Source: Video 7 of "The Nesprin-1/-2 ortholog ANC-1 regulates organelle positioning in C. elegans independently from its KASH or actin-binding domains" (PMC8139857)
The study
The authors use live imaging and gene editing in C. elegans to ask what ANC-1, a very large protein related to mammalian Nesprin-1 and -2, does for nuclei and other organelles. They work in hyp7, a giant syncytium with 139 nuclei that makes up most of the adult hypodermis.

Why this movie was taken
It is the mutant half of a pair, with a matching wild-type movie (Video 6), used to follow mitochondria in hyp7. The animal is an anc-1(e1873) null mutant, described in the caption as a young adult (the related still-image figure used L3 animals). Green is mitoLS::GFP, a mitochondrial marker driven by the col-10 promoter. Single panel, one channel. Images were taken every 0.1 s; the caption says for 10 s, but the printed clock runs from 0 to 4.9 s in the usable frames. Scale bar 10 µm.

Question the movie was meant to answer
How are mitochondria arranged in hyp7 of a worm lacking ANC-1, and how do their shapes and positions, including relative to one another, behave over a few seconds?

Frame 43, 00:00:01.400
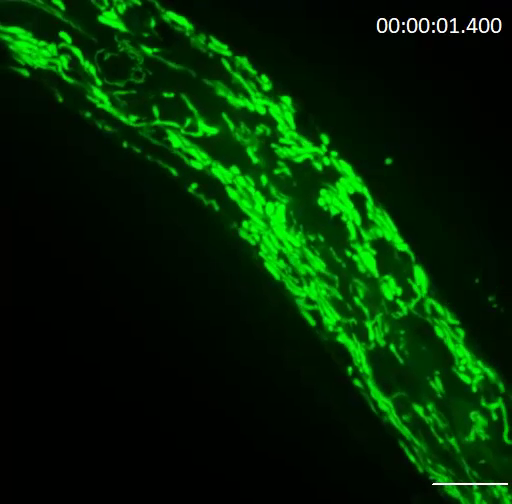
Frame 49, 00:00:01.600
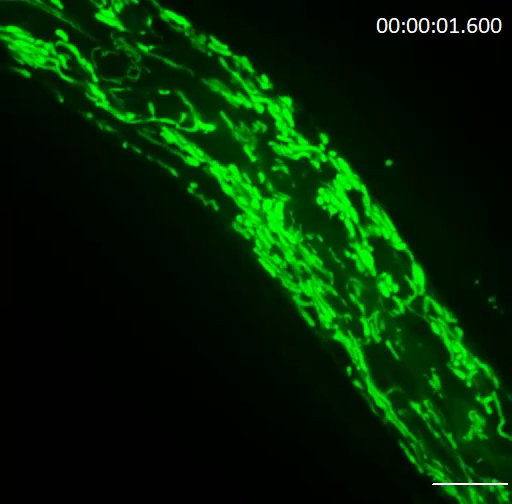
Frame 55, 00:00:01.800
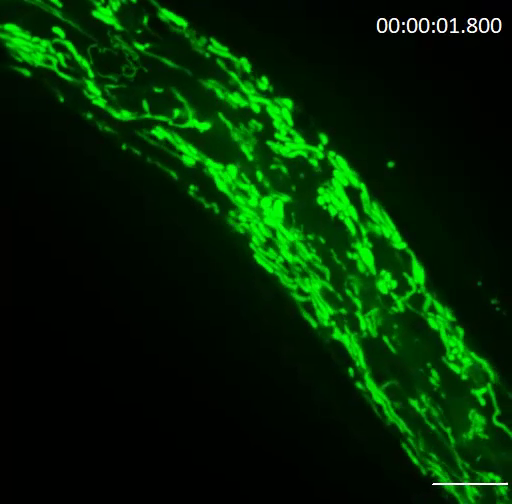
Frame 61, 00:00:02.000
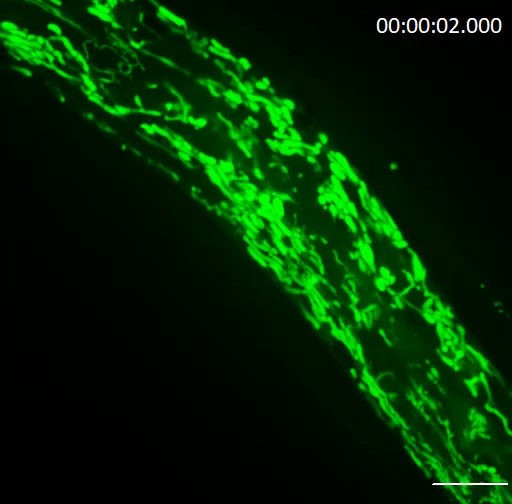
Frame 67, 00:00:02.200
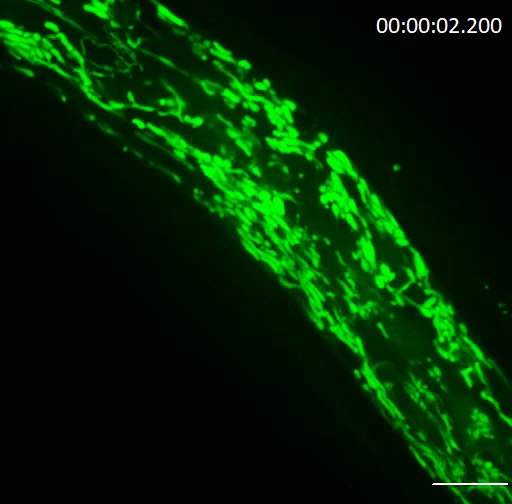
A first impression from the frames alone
A crumpled mitochondrial cluster re-extends with much of its layout intact, as if it has shape memory. Seen: the cluster shortens to a little over half its length by about 2.4 s and its loops close up. From about 2.8 s it lengthens again, and loops, beads and neighbour order are largely recognisable by 3.8-4.2 s. Free organelles in a purely viscous fluid need not regain their order, although slow flow that is simply reversed would also restore it. Inference: either a residual elastic network (ER, microtubules, intermediate filaments, or tubule continuity) survives without ANC-1, or the flow was kinematically reversible. The second option is easy to overlook and would need no elasticity.

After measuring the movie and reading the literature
Squashed mitochondria retrace their path as flow reverses
In one worm lacking the anchoring protein ANC-1, one group of skin mitochondria was squeezed to about two thirds of its length and then partly stretched out again through similar arrangements, in step with its surroundings, which fits being carried back and forth by moving cytoplasm better than a memory of its own shape.

The cause is untested: no volumetric data, no held bend and no matched wild type exist here, and the one runnable recoil test partly went against my reading. What follows rests on one cluster, one event and one animal.

In hyp7 of an anc-1 null worm, a mitochondrial cluster on the outer flank is squeezed and then opens again. This is seen. It shortens from 102 to 66 px (about 13.4 to 8.7 um) between 1.0 and 2.4 s, lengthens to 85 px by 3.8 s, and shortens again by 4.9 s. About half the loss is recovered. Neighbour order is kept in 157 of 159 node triangles, though it was also 95.7% kept at the crumpled stage. The 3.8 s image correlates at 0.76 with the cluster at 1.7 s and 0.27 with the crumpled state; its match to 1.0 s is 0.52 after alignment and no better than chance with translation alone. So it returns to its layout of about 1.8 s, not to its start.

Each later configuration fits an earlier one in reverse order, with residual 1.2-1.7 px from 2.8 s on, and 29 other tracked nodes match the same times within 0.1 s, less tightly. Cluster length follows the slip of neighbours along the wall (r = 0.71 to 0.99 for five of them; rates 0.94-0.98 at zero lag). Upstream material stretches while the cluster shortens. These argue against a memory belonging to this cluster. The simplest inference is that body movement pushes unanchored cytoplasm one way and partly back.

Against a purely viscous account: length and slip form a loop; for 0.4 s the wall marker moved the wrong way while the cluster went on lengthening; and near 4 s the cluster shortened before the wall turned. Neighbours kept slipping in the first of these, so elastic return of the whole cytoplasm, or forcing from elsewhere along the body, remains possible. Focus change is unlikely to be the main cause: body markers keep their spacing within 5%.

In one wild-type movie, pair distances change by at most about 5%, but that worm mostly translates. Neither of two other mutant movies showed comparable recovery (medians 0.07 and 0.12 against 0.43), with poorer tracking and no proof that flow reversed.

The paper already reports bulk flow on bending and unconnected mitochondria; Figure 9 does not plot their motion. Reversed slow flow restoring order is a known principle (PMC4496066, abstract). What is left as new is one measured instance of partial reversal. The observation stands; the shape-memory title is not needed.

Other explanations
(a) Residual elastic network through the cytoplasm (ER, microtubules, intermediate filaments): about 20%. For: lengthening continues while the wall marker reverses; the paper finds microtubules largely intact. Against: only about half recovers, and slip along the wall reaches 60-70 px, about 8-9 um (node 28: 268.8 -> 199.9 px). No measurement here separates it from driven flow.
(b) Shape memory of this cluster by tubule continuity: about 5%. Against: the separate fork and blob groups also return to matching inbound states, at about 1.8 and 1.5 s, and the separated pair 20-25 closes and reopens likewise.
(c) Tilt or focus change as main cause: about 5%. Against: nodes stay trackable, some spans keep their length, and the distance between body fiducials varies by under 5% (145.6-152.5 px) while the cluster loses 35%. For: a single optical plane, and small dots beside the animal change in brightness and number, so some focal movement is likely. Volumetric data would be needed to exclude it.
(d) Repeated or reversed playback: excluded; the clock advances and the 3.8 s cluster is not a copy of any inbound one compared (correlation at most 0.76).
(e) Tracker imposing order: unlikely as the whole story, but the pixel comparison uses node-based alignment and is not fully independent.

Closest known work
Nearest, opened: PMC8139857, the source: same movie; reports unanchored organelles and bulk flow on bending. Left as new: one measured event of partial reversal along a similar path. PMC8139855 (opened at search words), the eLife Insight on it: loss of anchorage and mechanical stability; no reversal in the passages read. PMC10645513 (opened at search words): models low-Reynolds-number flow driven by cortical contraction that carries nuclei in Drosophila; same physics class; restored order not in the passages seen. PMC4496066 (abstract only): reciprocating motion at low Reynolds number merely mixes and unmixes; the same principle in fluids and the stomach. PMC7031414 (abstract only): cytoskeletal forces in bulk cytoplasm; background. Seven searches found no paper reporting this in hyp7.

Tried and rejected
Wall displacement as sole driver: r about -0.88 with length at zero lag, -0.91 at 0.1-0.2 s, but the two part company at 2.8-3.2 s, so local slip was used. Local slip is itself organelle motion, so it cannot show what drives the flow. Concave-side and chord lengths as bending measures changed by only a few percent and did not settle the forcing. Node 22 failed the round trip and was dropped. Dense tracking kept only 43% of points in the main movie, so the nodes checked by eye carry the argument. Translation-only matching of 1.0 and 3.8 s gave 0.27 and does not support full restoration.

